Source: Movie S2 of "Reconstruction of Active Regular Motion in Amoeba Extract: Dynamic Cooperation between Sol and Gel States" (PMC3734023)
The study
The authors separate the contents of Amoeba proteus cells into a cytosolic extract (rich in actin, poor in myosin) and an actomyosin fraction (rich in myosin, with moderate actin), put the two together outside the cell, and study the behaviour and flow properties of the material. There are no living cells in this preparation.

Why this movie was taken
It is part of the basic description of the cell-free system. In the general protocol, 1 µl of actomyosin fraction is injected into 10 µl of cytosolic extract on a cover glass at room temperature, with 2 mM ATP added to one or both fractions; no inhibitor is mentioned for this movie. Single greyscale panel, dark-field microscopy with a CCD camera; no fluorescent marker is mentioned, so brightness reflects scattered light. The actomyosin fraction is the brighter material; the surrounding extract is the clear, dark region. The paper does not name the curved bright lines at the edge of the field. Playback is at normal speed; no clock is printed. Scale bar 1 mm.

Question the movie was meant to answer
What happens to the shape, boundary and position of the actomyosin fraction over time after it is placed in the cytosolic extract?

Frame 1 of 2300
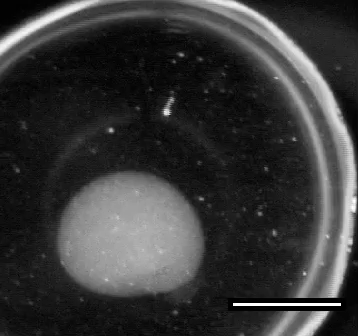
This is amoeboid contractile machinery without a cell: actomyosin fraction from Amoeba proteus, rich in myosin with moderate actin, lying in actin-rich, myosin-poor cytosolic extract. In the living amoeba, myosin II uses ATP to pull on actin filaments in the cortex, and this contraction, coupled to cycles of gelation and solation, drives cytoplasmic streaming and pseudopod extension. Here no plasma membrane, nucleus or substrate adhesion organises those forces. The experiment therefore asks whether the two fractions alone, presumably fuelled by the added ATP, can hold a boundary, change shape or move.

At the start the fractions have not mixed. The actomyosin forms one compact, rounded mass about 1.3 mm across, larger than a typical whole amoeba, and scatters light almost evenly, so it is probably dense with filaments and particles throughout, with no obvious contracted core. Its edge is fairly sharp against the clear extract, which suggests a cohesive gel or a viscous fluid that has barely begun to disperse; a still image cannot separate these. One side is slightly flattened, with a faint wisp of material beside it, perhaps left from injection or an early outflow. The faint arc beyond the opposite side could be dilute material or an optical effect. Contraction or movement cannot be judged yet.

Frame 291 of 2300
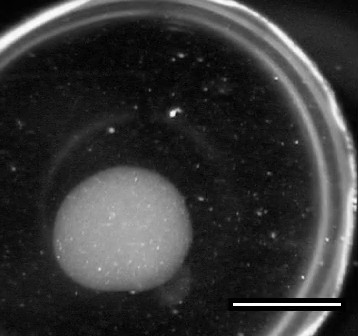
The actomyosin mass first spreads, then contracts as a unit. It widens from about 1.35 to 1.6 mm by around frame 120, mostly on the sides away from the wisp, and its scattering dims, so much the same material is probably thinning or swelling rather than simply being added to, although late flow from the injection could contribute. It then turns almost at once: from about frame 130 it shrinks back to roughly 1.3 mm, quickly at first and then more slowly, and brightens again.

Its edge retreats on all sides, and embedded particles draw together while largely keeping their arrangement. That fits a connected actin network pulled inward by myosin II, probably expelling fluid, better than dispersal by diffusion. Particles in the surrounding extract move little by comparison, which argues against bulk flow or refocusing. The small notch smooths out, while the faint wisp stays behind as the edge withdraws, so it is probably poorly connected to the network. The faint arc does not follow the mass, making an early outflow unlikely there.

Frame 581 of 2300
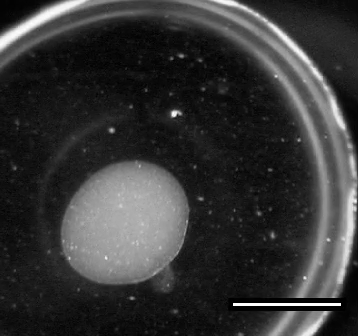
The contraction is becoming asymmetric: the mass starts to behave as if one side were squeezing its contents toward the other. Its width falls slowly from about 1.3 to 1.2 mm, but its height barely changes, because one flank advances by about 0.06 mm while the edge opposite it retreats by a similar distance. The margin carrying the wisp belongs to the retreating half, so the axis of movement runs across the wisp's side rather than straight away from it. Embedded particles travel the same way, some faster than the advancing edge, mostly after about frame 436. Extract particles move little, so bulk drift is unlikely to explain this.

Beside the wisp the boundary flattens, and by frame 533 a thin, strongly scattering rim lines it, later extending along the retreating edge. This is probably actomyosin compacted into a cortex-like gel that pushes softer material forward, as rear contraction is proposed to do in living amoebae. A refractive edge effect is possible, and myosin's location is not shown.

The wisp now narrows and is drawn along, so it is better connected than I suggested earlier.

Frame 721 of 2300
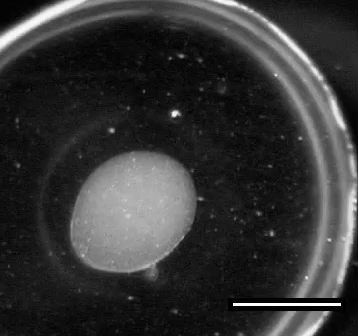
The actomyosin mass has shifted from shrinking to travelling: it moves bodily about 0.12 mm along the axis set up earlier, obliquely away from the wisp, with its dimensions almost unchanged, because the leading edge now advances nearly as fast as the rear retreats. Its contents move faster still. A bright particle starting near the rear streams about 0.45 mm forward through the interior, accelerating throughout, while particles at the rear flank and leading edge move much less. The interior is therefore flowing, no longer behaving as one connected network.

This strengthens the idea that a contracting rear gel pressurises a more fluid core, much as endoplasm streams within ectoplasm in a living amoeba. The scattering rim thickens and spreads up the rear flank, while the leading margin shows none, so more material is probably gelling at the back. The wisp shortens against the rear, resembling a uroid. A few extract particles beside the front shift slightly backward while most stay put, fitting fluid displaced around the mass rather than a current carrying it.

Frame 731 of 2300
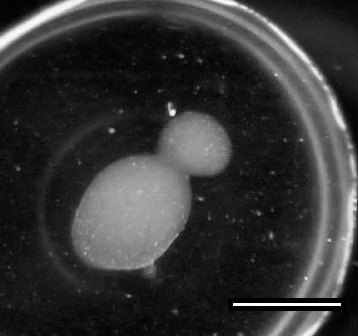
The actomyosin mass suddenly bursts forward: its contents jet through a local breach in the leading margin and round up as a bleb-like lobe outside. Most of the lobe emerges within three frames, then growth slows sharply, reaching about 0.65 mm across and joined by a neck roughly 0.35 mm wide. Meanwhile the parent shrinks by about 5% in each dimension. If both bodies are roughly spherical, that loss approximately matches the lobe's volume, and interior particles stream toward the neck, so material is transferred rather than newly assembled.

This supports contraction pressurising a fluid core, with a weak spot in the gel probably rupturing or solating. The rest of the front holds its shape around the neck, so a confining layer probably exists there too, not only at the bright rear rim. The outburst resembles blebbing in living cells, but without a plasma membrane. Nearby extract particles are nudged outward, consistent with the lobe pushing fluid aside.

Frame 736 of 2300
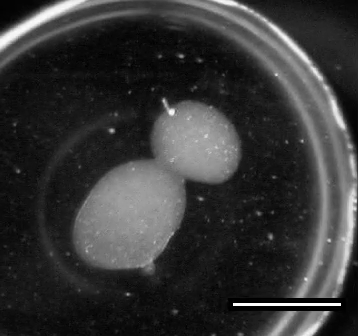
The actomyosin mass is still emptying through the breach, and the lobe inflates rather than travels. It grows from about 0.65 to 0.8 mm across, fastest at first, with its edge advancing on nearly all sides, so its volume roughly doubles if it is near-spherical. The slowdown I noted earlier was therefore not the end of the outburst.

The parent loses a roughly matching volume, mainly because its front and one flank pull back while its rear base stays almost still. The neck remains about 0.35 mm wide and is drawn backward with the front. The gel around the breach is therefore probably stiff and under tension, recoiling as the fluid core escapes; continued contraction could look the same. Scattering particles gather toward the lobe's far side, as expected if the jet carried them. The lobe keeps a smooth boundary without a membrane, perhaps through new gelation at its surface. Nearby extract particles shift outward, fitting displacement rather than mixing.

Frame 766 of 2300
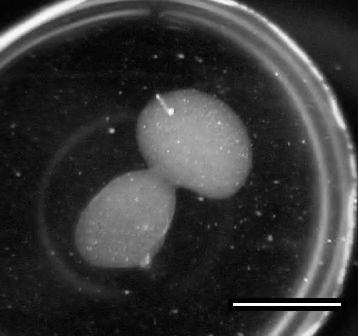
The actomyosin mass keeps emptying through the neck, and the lobe overtakes its parent, widening from about 0.8 to just over 1 mm while the parent shrinks from about 1.0 to 0.9 mm. The flow is running down: a particle inside the lobe still drifts outward, but at only a fraction of its initial speed. Either the contracting gel is losing its pressure difference with the lobe, or the core is becoming more viscous.

The lobe gains more visible area than the parent loses. The parent also dims relative to the lobe, so it is probably thinning in depth, though lobe spreading or fluid uptake could contribute. Its front recoils another 0.1 mm, carrying the neck, while the rear stays nearly fixed and draws in the wisp. The neck does not widen, so the surrounding gel still resists tearing.

Particles clustered in the lobe spread apart, fitting inflation. One bright particle stays put as the lobe expands past it, probably stuck to the glass.

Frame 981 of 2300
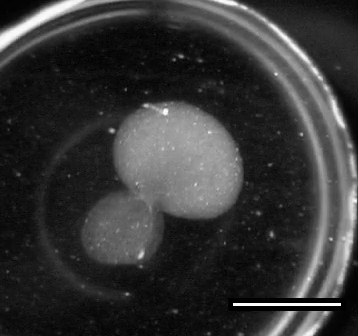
The expelled lobe now repeats the cycle of the original mass, swelling and then contracting. Until about frame 850 it widens from just over 1 to about 1.3 mm and dims, while the parent drops to about 0.8 mm. Over the same period the neck narrows from about 0.33 to 0.16 mm and the parent's scattering rim becomes continuous across the old opening. The gel has probably resealed the breach, or drawn it nearly shut, which would end the filling.

From about frame 860 the lobe shrinks to roughly 1.2 mm and brightens. A contractile network therefore probably persisted or re-formed after the jet, with myosin again pulling on actin. This contraction is lopsided: the far margin retreats 0.2–0.25 mm while the side facing the parent advances about 0.1 mm and comes to overlap it, and inner particles shift the same way. The lobe is thus drawn back onto its parent, perhaps by gel remaining at their junction. The bright particle hardly moves, but its strand swings with the retreating edge, which supports partial sticking to the glass.

The parent changes little in size but keeps dimming, so it is probably thin and largely emptied. Its bright sheet lies inside the outline, with dilute material beyond, perhaps gel that has peeled inward from the boundary.

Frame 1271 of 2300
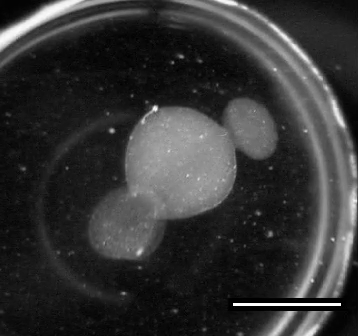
The expelled lobe has repeated the whole sequence: it contracts slowly, then bursts. Up to frame 1223 it rounds and shrinks from about 1.2 to 1.1 mm, as a thin scattering rim appears along parts of its margin. At about frame 1257 the margin gives way on the side opposite the old parent, and a second lobe about 0.4 by 0.3 mm is outside within four frames, reaching about 0.6 by 0.45 mm by frame 1271. The opening is therefore nearly as sudden as the first burst. The first lobe drops to just over 1 mm, a loss roughly enough to supply the new lobe, and streaks beside the new neck suggest inflow.

The rim preceding the burst strengthens the view that material expelled as fluid gels at its surface, contracts and pressurises its core until a weak spot fails. The breach opens beside the brightest stretch of rim on that side, not through it, which fits failure where the gel is thinner. The capacity to contract and rupture therefore passes to the daughter mass, without a cell or membrane.

The old parent shrinks little but is drawn toward the lobe, with an arc of gel, or overlap in depth, at their junction. The bright particle I thought stuck shifts about 0.1 mm, so it is loosely held at most.

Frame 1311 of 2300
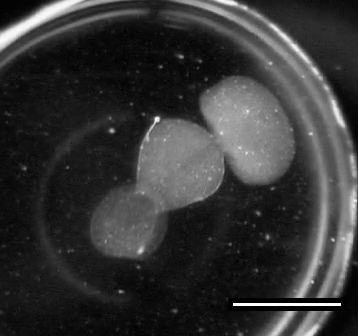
The first expelled lobe is now emptying into its own daughter. It shrinks from just over 1 to about 0.85 mm across, while the new lobe inflates from about 0.6 by 0.45 to 1.1 by 0.7 mm. The two volume changes roughly match, and streaked particles beside the neck fit continued inflow. After the sudden opening, the outflow speeds up until around frame 1290 before easing, whereas the first burst was fastest at the start. Sustained squeezing by the donor, perhaps with a breach that widens, probably drives it.

The donor withdraws from nearly all sides and dims as its rim brightens on both flanks. Its gelled shell is therefore probably contracting and compacting around a draining core. The receiving lobe becomes the brighter body, probably as it thickens in depth, and spreads sideways more than outward, perhaps because the nearby edge of the extract limits it.

The oldest parent hardly changes size, so little material seems to flow backward; its neck may be closed or too resistant. The bright particle moves inward with the donor's margin, which suggests attachment there rather than to glass.

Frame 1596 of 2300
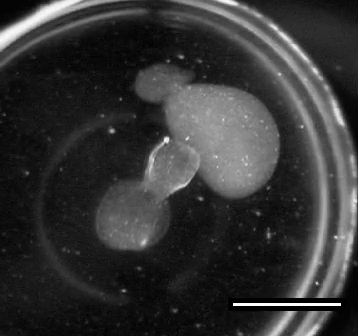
The actomyosin passes its contents on again: the first lobe nearly empties, and the second lobe fills and then breaches. The first lobe shrinks from about 0.8 to 0.5 mm, fast at first, while its rim brightens and thickens, so its gel is probably compacting into a drained shell. The second lobe swells mostly before about frame 1406. Its far margin then retreats about 0.15 mm while its inner margin advances.

The oldest parent shifts slightly toward the first lobe too, so the contracting shell between them probably tethers and draws in both neighbours, although the second lobe may also contract by itself.

Around frame 1501 a nub breaks through the second lobe's flank and grows gradually to about 0.55 by 0.37 mm. It is dimmer than its source, so probably thinner or more dilute. No bright rim preceded it, so my earlier rim-then-burst sequence is not obligatory; a weak, poorly scattering gel may suffice. The bright particle keeps following the shell's margin, which supports attachment there.

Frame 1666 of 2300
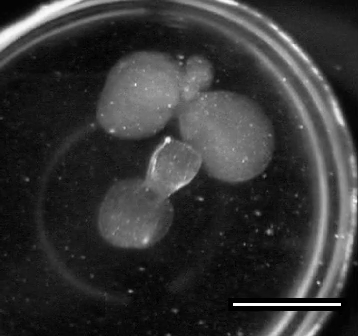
The second lobe now empties in earnest: the slow leak at its flank becomes a fast outflow after a further breach. Around frame 1619, dim material spills from beside the first nub's base. It fills quickly and has merged with the nub into one rounded lobe by frame 1654, about 0.8 mm across and still growing. The closing cleft suggests boundaries that are still fluid or weakly gelled, whereas a small side bud stays separate and bright, so its gel is probably firmer.

The donor shrinks on nearly all sides, from about 1.05 to 0.85 mm, and dims as the new lobe brightens. The loss roughly matches the gain, and particles streak near the neck around frame 1631, so contents are being transferred. The donor's weak gel probably still squeezes, and the wider opening lowers resistance to flow.

The drained first lobe and oldest parent barely change, so this contraction is probably powered locally, by the second lobe itself.

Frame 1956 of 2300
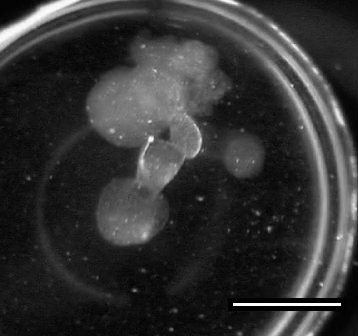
The second lobe drains as the first did, leaving a compact shell, while its contents move on and breach again. It shrinks steadily from about 0.85 mm to 0.3 by 0.4 mm. A scattering rim brightens mainly after frame 1859, when most of the material has gone, so the rim probably marks gel compacted by contraction rather than a prerequisite for bursting.

The third lobe fills to nearly 1 mm, already bulging toward the extract edge from about frame 1740 while it fills, and later spills sideways as its main body shrinks. The second lobe also breaches on its far flank at about frame 1807, and within some 50 frames expels a dim body about 0.35 mm across. This barely grows afterward and keeps only a faint trail, so its supply has probably been cut.

The newest outflow is ragged rather than smooth, perhaps through weaker surface gelation or crowding at the edge. The side bud also frays and meets it, so its gel was less firm than I suggested.

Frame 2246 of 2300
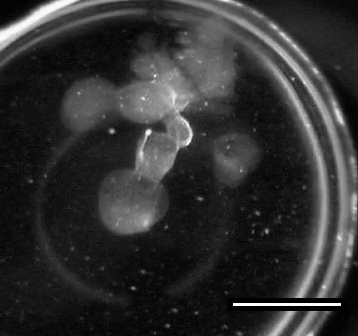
The third lobe runs the cycle again: it contracts, compacts gel on one side and bursts on the other. It first feeds the sideways spill, which rounds up into a smooth body by frame 2004, so the raggedness I noted earlier was not a lasting failure to form a boundary. A scattering band then builds at the lobe's inner end, and between frames 2149 and 2198 a new lobe emerges from the opposite flank. It reaches about 0.5 mm as its donor shrinks from about 0.7 to 0.5 mm long and brightens. Loss and gain are roughly similar, which again fits a rear gel squeezing a fluid core.

The older shells and the original parent shift about 0.1 mm toward this contracting lobe, so residual gel probably tethers the chain. The isolated body hollows and bulges after frame 2053, perhaps contracting independently, though passive dispersal is possible. The spill frays against the extract edge, with a dark cleft behind it.

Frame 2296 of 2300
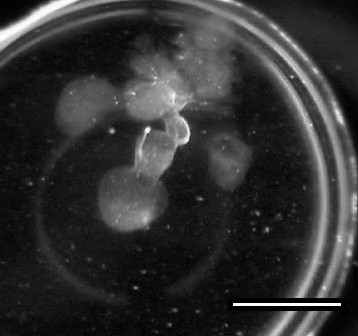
The third lobe keeps squeezing its contents into the newest lobe, more slowly than during the burst. The donor shortens from about 0.53 to 0.46 mm, while the newest lobe grows from roughly 0.5 to 0.56 mm. A bright particle inside the donor moves about 0.1 mm toward the neck, farther than most of its boundary, so the core is still flowing through a gel that probably keeps contracting at the inner end. No new breach appears.

The older shells and original parent creep another 0.03 mm or so toward this lobe, which supports residual tethering. The isolated body also shifts about 0.06 mm toward the chain and narrows, while many extract particles below it stay put. A faint strand may still connect it, or local inflow may draw it in, so "isolated" was probably too strong. The sideways spill frays further and its cleft blurs, suggesting weak gel there. The machinery is therefore still active as the movie closes, having passed material through successive lobes without a cell.

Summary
Amoeba actomyosin, without cell or membrane, behaves as a contractile gel around a fluid core. Myosin II presumably uses the added ATP to pull on actin, pressurising the core until the gel fails at a weak spot. The rounded mass first spreads (to about frame 120), then contracts. By frame 533 its rear carries a scattering rim, probably compacted gel, and by frame 721 the mass and its contents move forward. Near frame 725 the contents burst through the front into a bleb-like lobe, which swells to about 1.3 mm by frame 850 as the neck behind it narrows and probably reseals. The lobe then contracts and is drawn back against its parent.

That lobe bursts abruptly at about frame 1257 and drains into a second. The second breaches around frames 1501 and 1615, filling a third, and expels a small body from about frame 1807. The third spills sideways, then bursts at about frame 2185. Drained bodies remain as a chain, two of them compact, bright-rimmed shells, and the newest lobe is still filling at frame 2296.

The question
The actomyosin fraction does not simply disperse. It contracts, becomes asymmetric, and moves by repeatedly expelling its contents into new lobes, leaving drained bodies behind. The movie answers this clearly for shape and position: frames 1, 731, 981, 1666 and 2296 show one mass becoming a branching chain that reaches toward the extract edge. Most extract particles move little, so bulk drift is an unlikely cause.

The boundary is answered partly. It stays mostly smooth, breaches locally and re-forms around each lobe, but frays in the late spill (frame 2296). Whether it is a gel, and where actin and myosin lie, cannot be seen here. In the paper's companion movie with labelled actin (Movie S4), actin concentrates as the body shrinks, is dense at the surface, and fades where the boundary opens, which supports a gelled shell. Without an ATP-free or myosin-inhibited control, the motor is inferred.

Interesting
1. Drained bodies end differently. The first and second lobes collapse into bright-rimmed shells about 0.45 and 0.3 mm across, whereas the original mass stays broad and dim at about 0.65 mm (frames 1666, 2296). In a second preparation (Movie S3) many emptied bodies also become bright-rimmed shells, so the original mass may be the exception. Gel strength or myosin retention may differ. The difference is clear, the cause a guess. Labelled actin and myosin, with microrheology, could test it.

2. Successive breaches often open away from the previous donor, as at frames 1271 and 2198, although flank breaches also occur. Compacted gel near the old neck may bias the next rupture, giving memory of direction without a cell. Confidence is low: in Movie S3 lobes emerge on several sides. Mapping breach angles in many preparations, or weakening the gel locally, for example by laser ablation, would test this.

3. Old shells shift toward contracting lobes. Between frames 1956 and 2246 the original mass moves about 0.12 mm while several extract particles beside it stay within about 0.02 mm, so residual gel probably transmits force along the chain, more likely than local inflow. Cutting a neck while tracking nearby extract particles would separate them.

